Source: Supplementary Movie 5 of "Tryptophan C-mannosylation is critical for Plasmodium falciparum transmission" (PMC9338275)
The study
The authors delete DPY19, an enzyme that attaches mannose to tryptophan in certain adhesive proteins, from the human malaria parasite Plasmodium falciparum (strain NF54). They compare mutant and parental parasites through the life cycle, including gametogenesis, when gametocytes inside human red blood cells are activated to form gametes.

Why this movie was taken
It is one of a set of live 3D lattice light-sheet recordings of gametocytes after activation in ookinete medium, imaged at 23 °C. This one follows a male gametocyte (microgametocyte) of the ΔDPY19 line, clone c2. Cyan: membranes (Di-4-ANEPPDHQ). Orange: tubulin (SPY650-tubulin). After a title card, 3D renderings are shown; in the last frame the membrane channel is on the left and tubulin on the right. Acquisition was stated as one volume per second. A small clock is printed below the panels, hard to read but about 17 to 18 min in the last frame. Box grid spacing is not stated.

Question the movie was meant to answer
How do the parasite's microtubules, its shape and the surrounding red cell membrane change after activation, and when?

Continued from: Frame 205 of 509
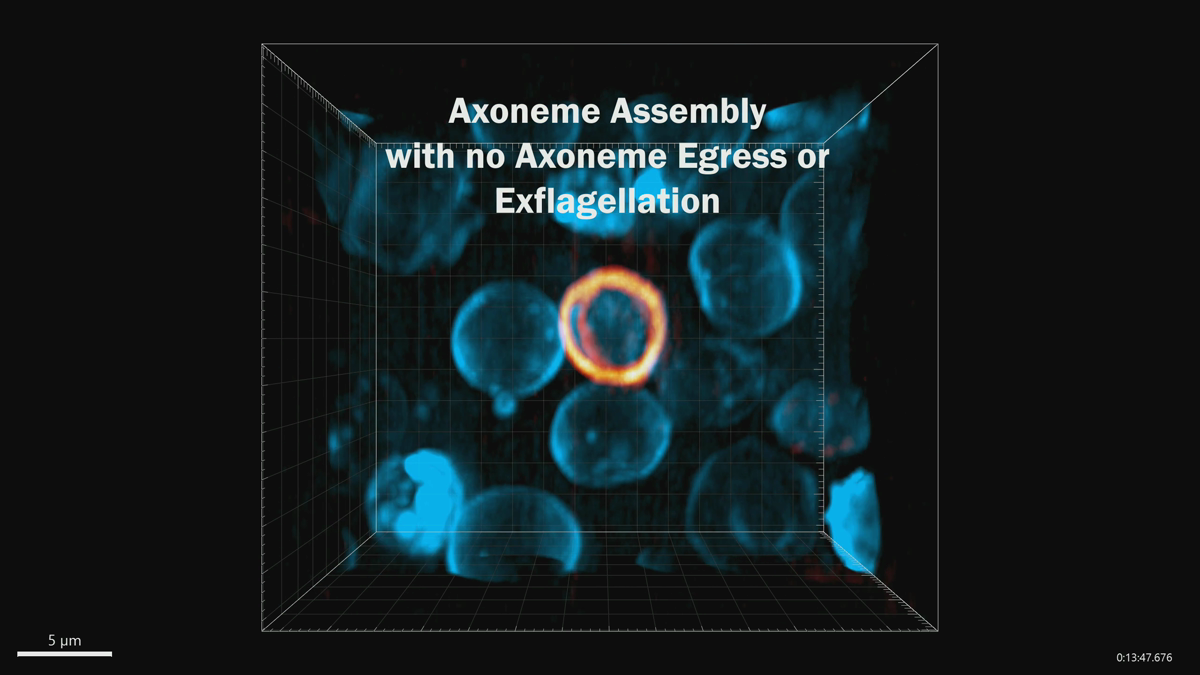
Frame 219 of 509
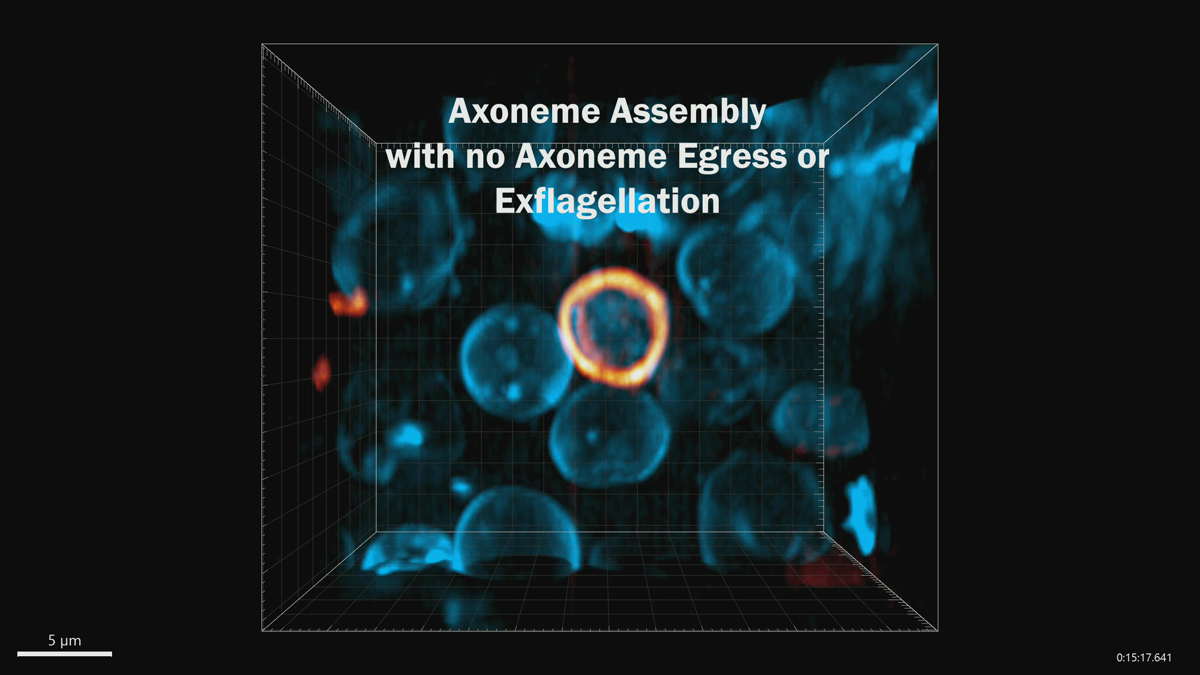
The male remains arrested with its axonemes still enclosed. From 13:48 to 15:18 its tubulin ring keeps the same size and position, and the inner strand stays along the same side. Displayed tubulin still rises, by about a tenth, so the coil is stable and slowly gaining microtubule or dye, and not breaking down. The coil has held its size for about five and a half minutes since 9:48, which weakens a brief pause before release as the explanation, though a long delay is still possible.

The adjoining red cell turns late in the interval, shifting its small edge blebs out of profile and bringing membrane spots onto its visible face. The male's other close neighbour keeps its single spot in place, so local flow or settling is a likelier cause than beating axonemes.

Separate tubulin enters at the volume's edge, well away from the male. It begins as a faint patch and at about 15:00 is a strand of roughly 6 µm, then shows as two compact pieces at 15:06 to 15:18, probably one filament passing in and out of the imaged volume. It could be a flagellum or microgamete of another male; it has no visible connection to this one.

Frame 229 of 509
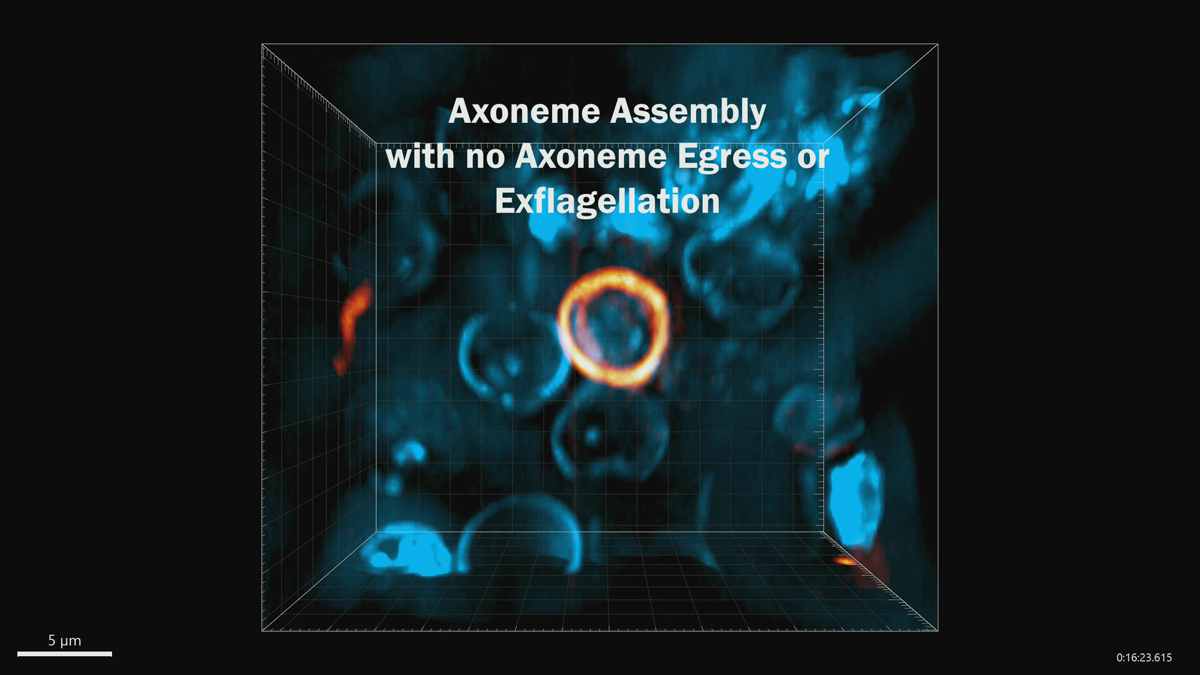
The male remains arrested, with its axonemes still coiled inside. From 15:18 to 16:24 the tubulin ring keeps its size and position, and the inner strand stays on the same side, so the coil has held its size for about six and a half minutes. No flagellum emerges, and its close neighbours hold their places without visible jolting.

By 16:24, cells across the field suddenly show gapped, hollow outlines, and one near the edge almost disappears. Such a simultaneous change is most likely a new cut or rendering of the volume, so these gaps are not evidence of membrane rupture. The opened view shows membrane signal still lying within the male's coil, consistent with a nucleus or other internal membranes.

The tubulin at the volume's edge again becomes a filament: two compact pieces at 15:18 join as a bent, forked strand of about 7 µm by 15:36, then a shorter curve of about 5 µm. This repeated switching fits a filament moving through the boundary better than the growth of a new structure. It could be another male's flagellum or a free axoneme or gamete, but no connection to this male is visible.

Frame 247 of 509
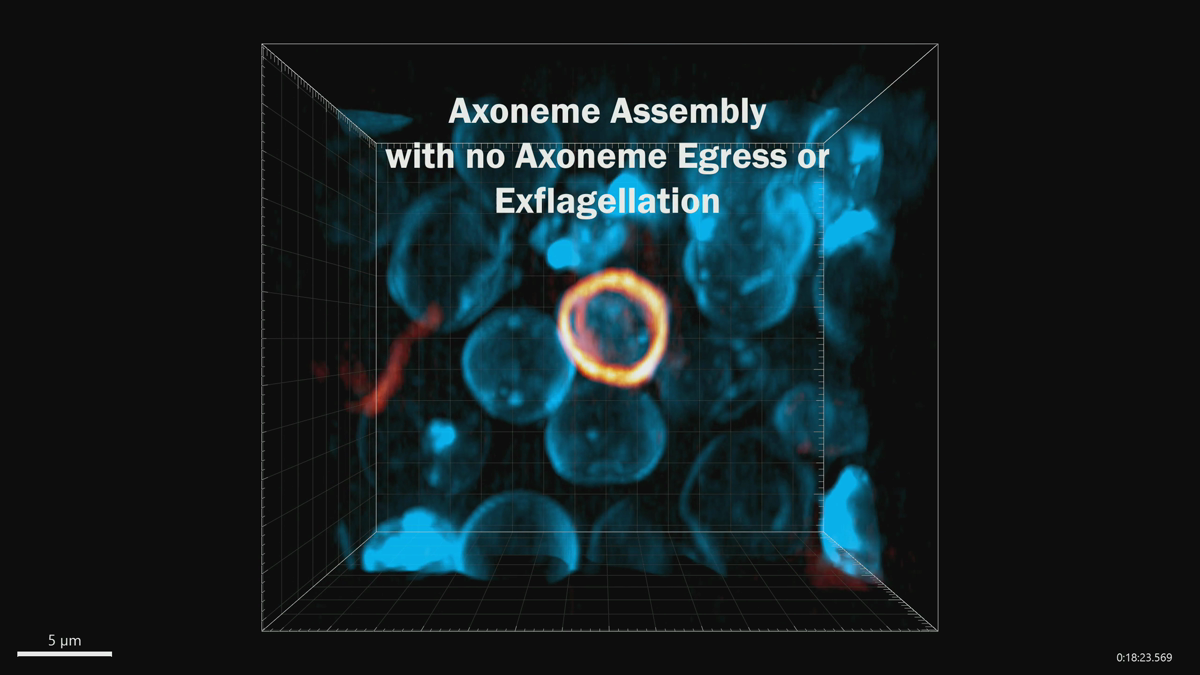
The male remains arrested with its axonemes coiled inside, now more than eight minutes after the coil reached its present size at about 9:48. From 16:24 to 18:24 the tubulin ring and inner strand keep their size and position, with only a slight further rise in tubulin signal, and no flagellum emerges. Neighbouring red cells regain complete outlines by 16:42, which confirms that the gaps at 16:24 came from the rendering and were not ruptures.

The tubulin strand at the volume's edge behaves very differently. It is compact at 16:42, a wavy filament of roughly 11 µm at 17:06, short and bent by about 17:20, then a longer curve that ends with a fork. It reshapes within seconds while the red cells beside it hold their places, so active bending is more likely than drift, although clipping at the boundary hides part of it. This suits a free microgamete or axoneme, or a flagellum of another male outside the volume, more than the static coil I also considered. If it belongs to a mutant male, losing DPY19 may not block release in every cell; its source and membrane covering are not visible.

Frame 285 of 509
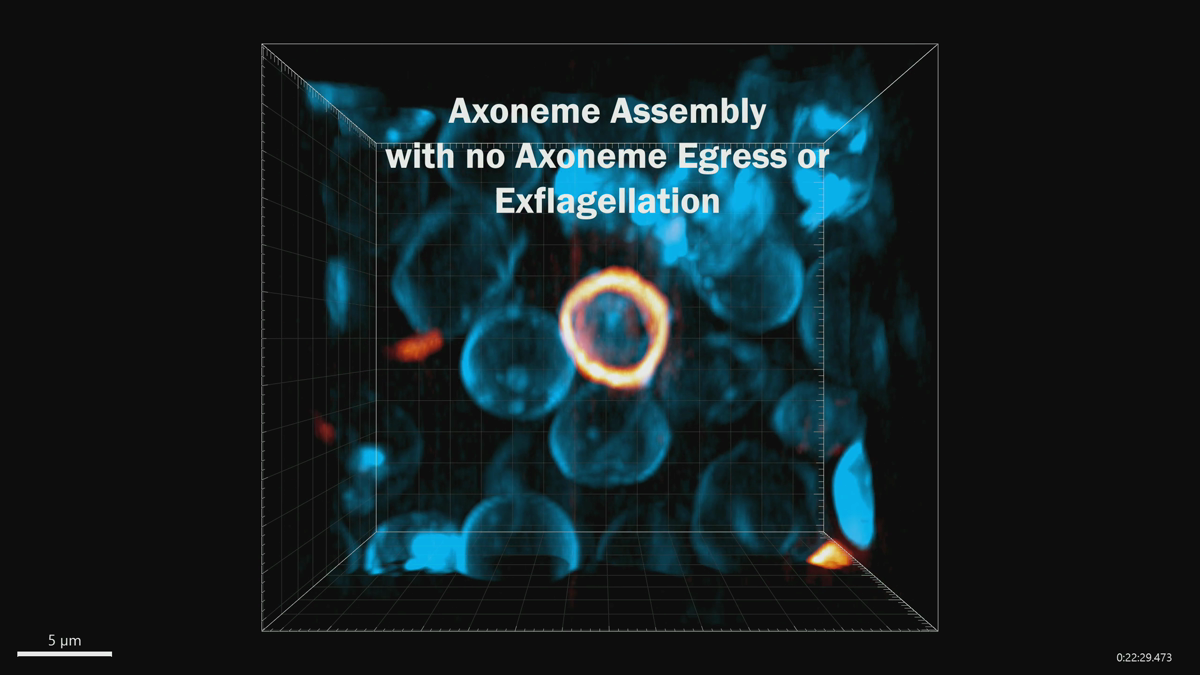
The male is still arrested, and failure now looks more likely than delay. If the clock starts at or after activation, at least 22 minutes have passed, beyond the usual release window, although 23 °C could slow it. From 18:24 to 22:29 its tubulin ring keeps its size and place and the inner strand persists along the same side, so the coil has held its size for over twelve minutes. Its tubulin signal also levels off by about 21 minutes, so axoneme growth, dye uptake, or both have now ended. Membrane signal inside the coil shifts slightly towards the centre, perhaps from nuclear or internal membrane movement, but no gap or flagellum appears.

The loose filament near the volume's edge keeps changing shape: an arc at 19:00, a continuous hook of roughly 13 µm at 21:06, a bent wave again about a minute later, then a short rod at 22:29. The adjoining red cell stays in place meanwhile, though a faintly outlined cell beneath the filament shifts by about 3 µm. Repeated reversal of the bend beside a still cell suggests a beating flagellum, with flow less likely. The hook's length suits a free microgamete or another male's flagellum, and the separate pieces seen at other times may be one filament partly out of view. Its parent is unseen.

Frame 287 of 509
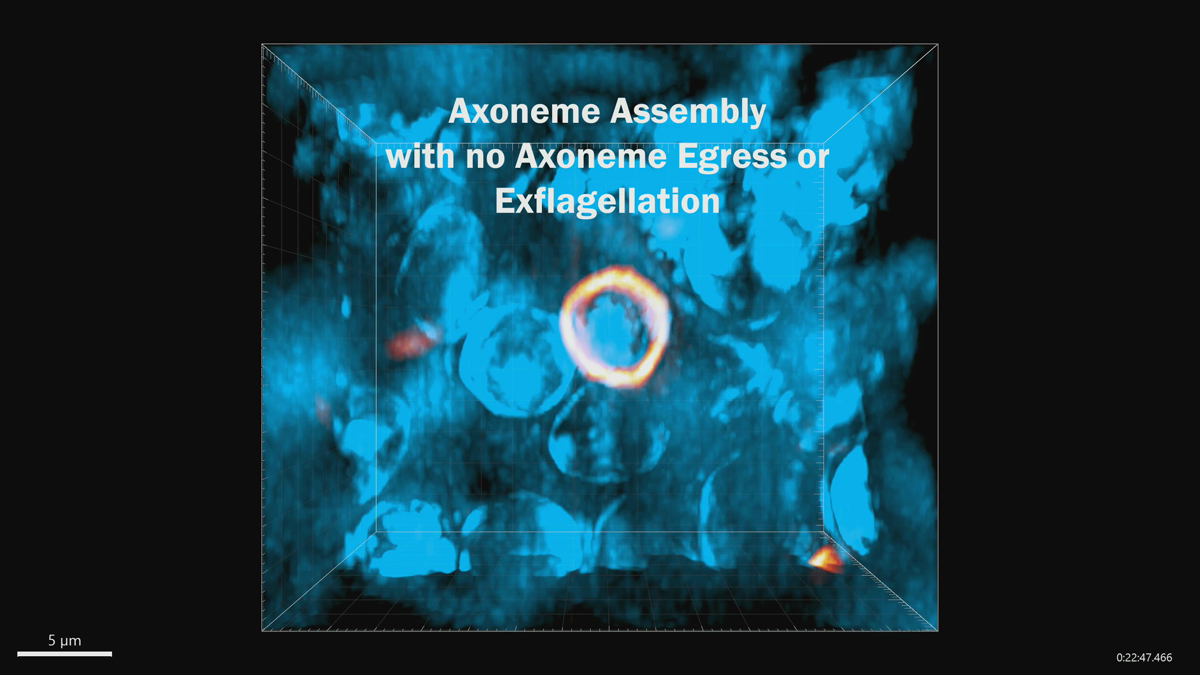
The male remains arrested: over these 18 seconds its tubulin ring keeps its size and position, with no projecting flagellum. Membrane signal jumps at once in the parasite, the uninfected red cells and the cell-free medium, having still been normal at 22:35. That makes a change in membrane display or signal scaling much likelier than mass lysis or a sudden rise in membrane.

Signal also floods the space inside the coil, but because the medium and the red cells brighten equally, this says nothing new about the male's nucleus or internal membranes. No separate, wider envelope shows around the coil, although haze could hide a thin or ruptured one, so the membrane that holds is still unidentified.

The loose tubulin pieces stay short and nearly in place. This gives no new support for active beating, and their dimming is probably due to the overlying membrane haze rather than depolymerisation.

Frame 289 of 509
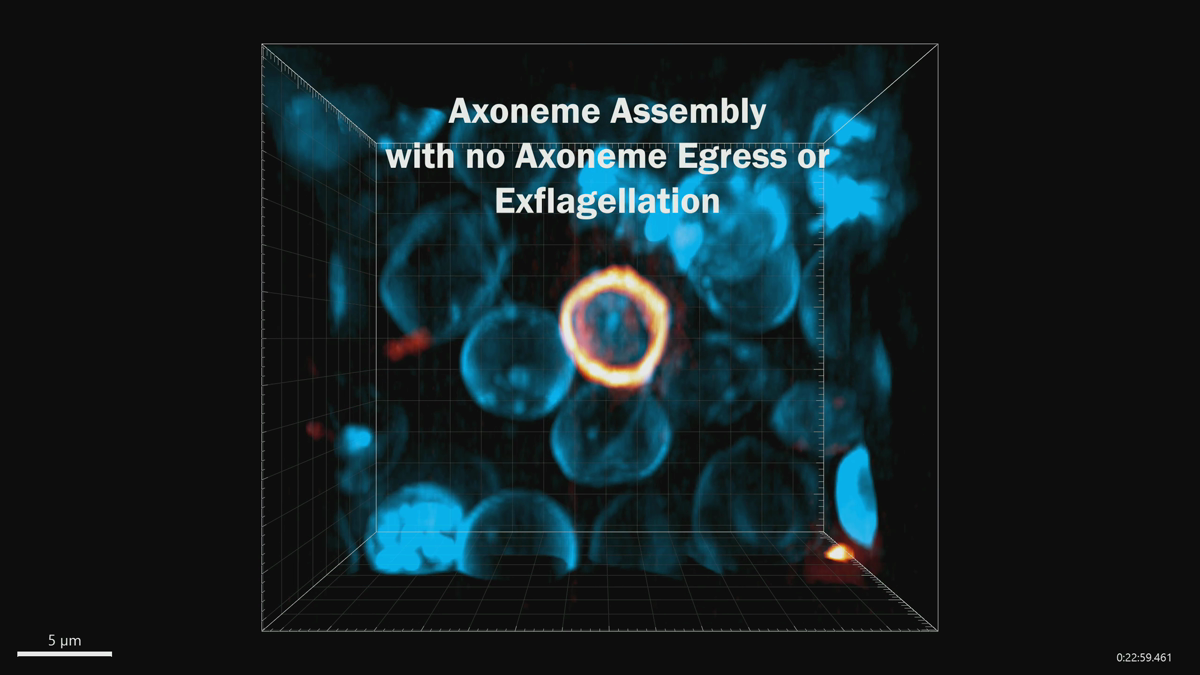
The male remains arrested with its axonemes coiled inside. From 22:47 to 22:59 the tubulin ring keeps its size and position, and no flagellum projects.

The membrane surge reverses within six seconds. Neighbouring red cells reappear with complete outlines in their former places, and the medium clears, so this was a brief display or scaling change, not lysis or membrane synthesis. At normal signal only a patchy central body remains inside the coil, possibly nucleus or other internal membrane.

With the haze gone, the male still shows no separate, wider envelope. Any remaining vacuole or host membrane therefore probably lies against the parasite surface, but dim or lost host membrane would look similar.

The loose tubulin rod reappears near its former place, confirming that overlying signal had dulled it. Its slight shortening from 22:53 to 22:59 could be tilt, so it does not show beating or depolymerisation.

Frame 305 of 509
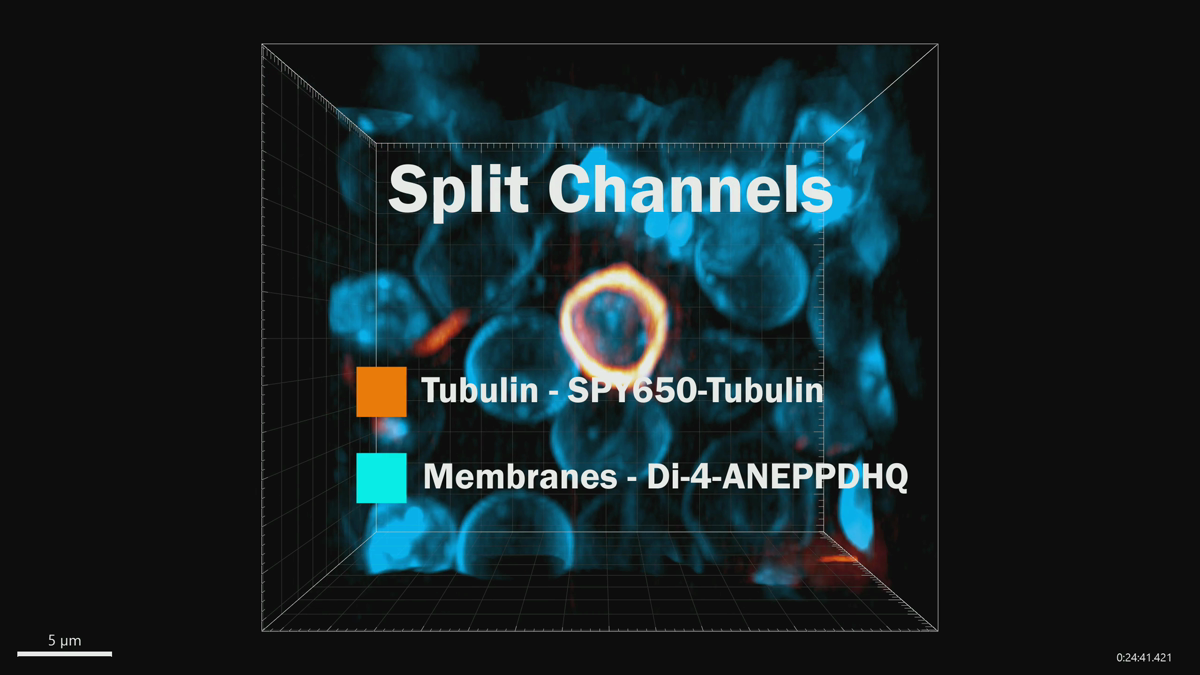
The male remains arrested, with its axonemes still coiled inside and the coil at its present size for almost fifteen minutes, since about 9:48. From 22:59 to 24:41 the tubulin ring varies only slightly in outline and no longer brightens, membrane signal inside stays patchy, and no flagellum projects. Its two close neighbours also hold their places, so there is still no sign of forceful beating.

The loose tubulin at the volume's edge is more mobile. Beside a small, nearly stationary membrane body, tubulin is a short bright piece at 23:17, almost gone by 23:29, then a thin curved strand of several micrometres at 24:11 and 24:23. A flexible axoneme or microgamete touching that body would explain this, but the contact could be overlap in projection.

The nearby rod steepens and shifts inward as a speckled cell drifts in beside it, so the cell or shared flow may be carrying it. Rod and strand could still be parts of one filament joined outside the volume; neither connects visibly to this male.

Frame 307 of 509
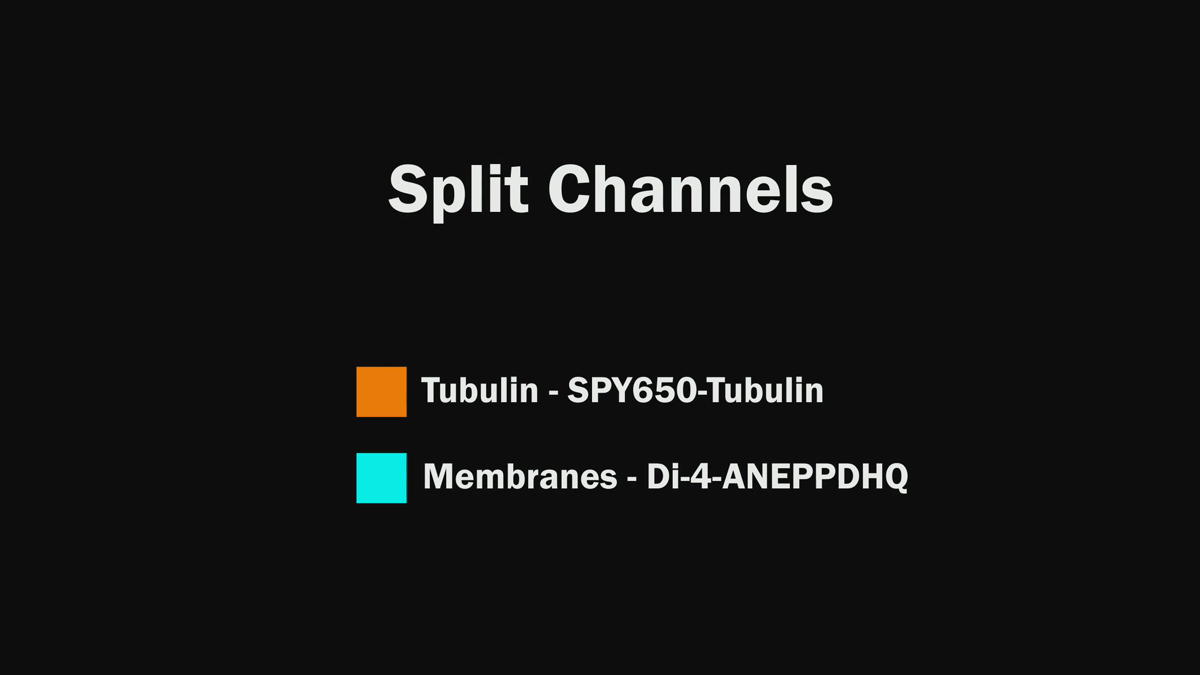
The male is still arrested at 24:47, the last time point of this merged sequence. Its tubulin ring is unchanged from six seconds earlier, membrane signal inside remains patchy, and no flagellum projects. The axonemes have stayed in a coil of the same size for about fifteen minutes, which favours failed egress over delay in this one cell, though the membrane that holds it is unidentified.

Tubulin outside the male is still shifting: a piece at the volume's edge becomes clearer beside the loose rod. It could be the mobile strand coming back into view, but the two do not visibly join, and drift would look the same.

The card now announces separate channels, so the disappearance of the cells is not biological. If the same recording is replayed, it will not be an independent test of the arrest. Membrane signal alone could, however, show whether an envelope lies beneath or around the bright axoneme ring, and tubulin alone could show the strands within it.

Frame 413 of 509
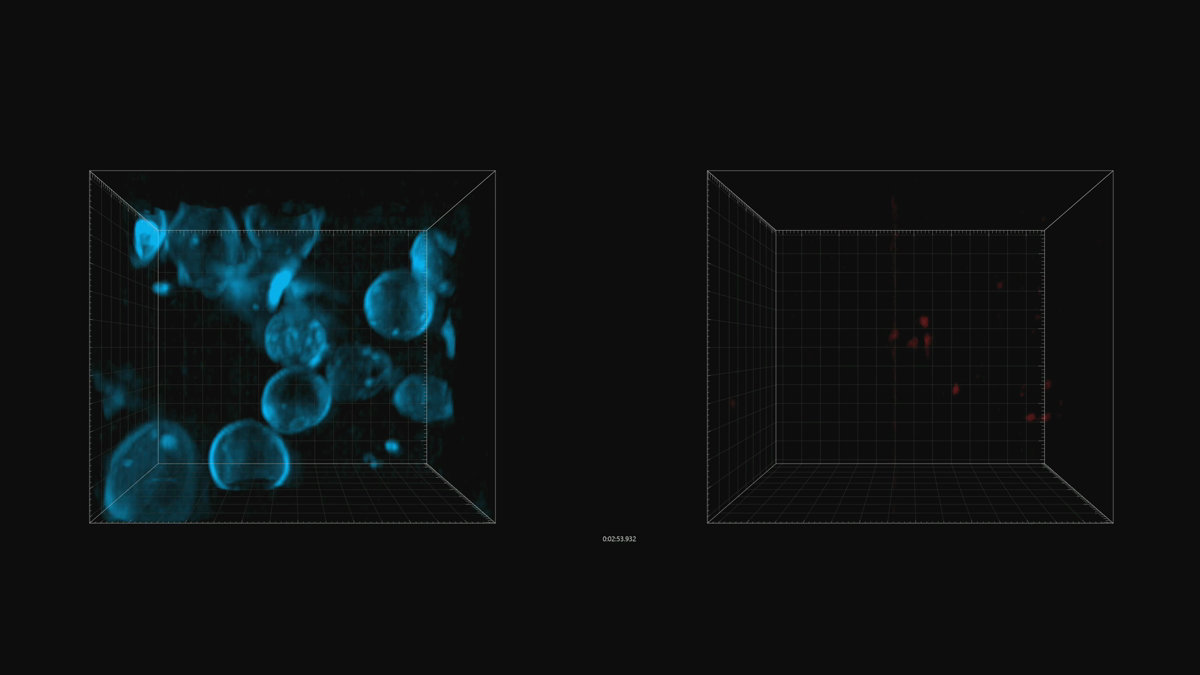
This replay returns to the male's early stage, before its axonemes lengthen, so it cannot count as a second test of the arrest. The male is absent at 1:48 and in place by 2:30. Its tubulin, viewed alone, is a loose central cluster that by 2:54 resolves into about four separate foci, with no cortical bundle or coil. Spindle poles or basal bodies moving apart during genome replication could explain this, but its membrane pattern also changes, so rotation is possible.

Membrane signal alone shows the male packed with puncta and short curved profiles, whereas uninfected red cells have strong rims and emptier interiors. The male lacks a comparably strong rim, so its host membrane may be thin, tightly apposed or already altered; this view cannot tell which. The bright rod-shaped membrane body beside it at 2:54 appears while other cells drift in, and is probably not shed by the male.

Weak tubulin spots on the two nearby patchy cells stay almost fixed, with no sign of axoneme growth there.

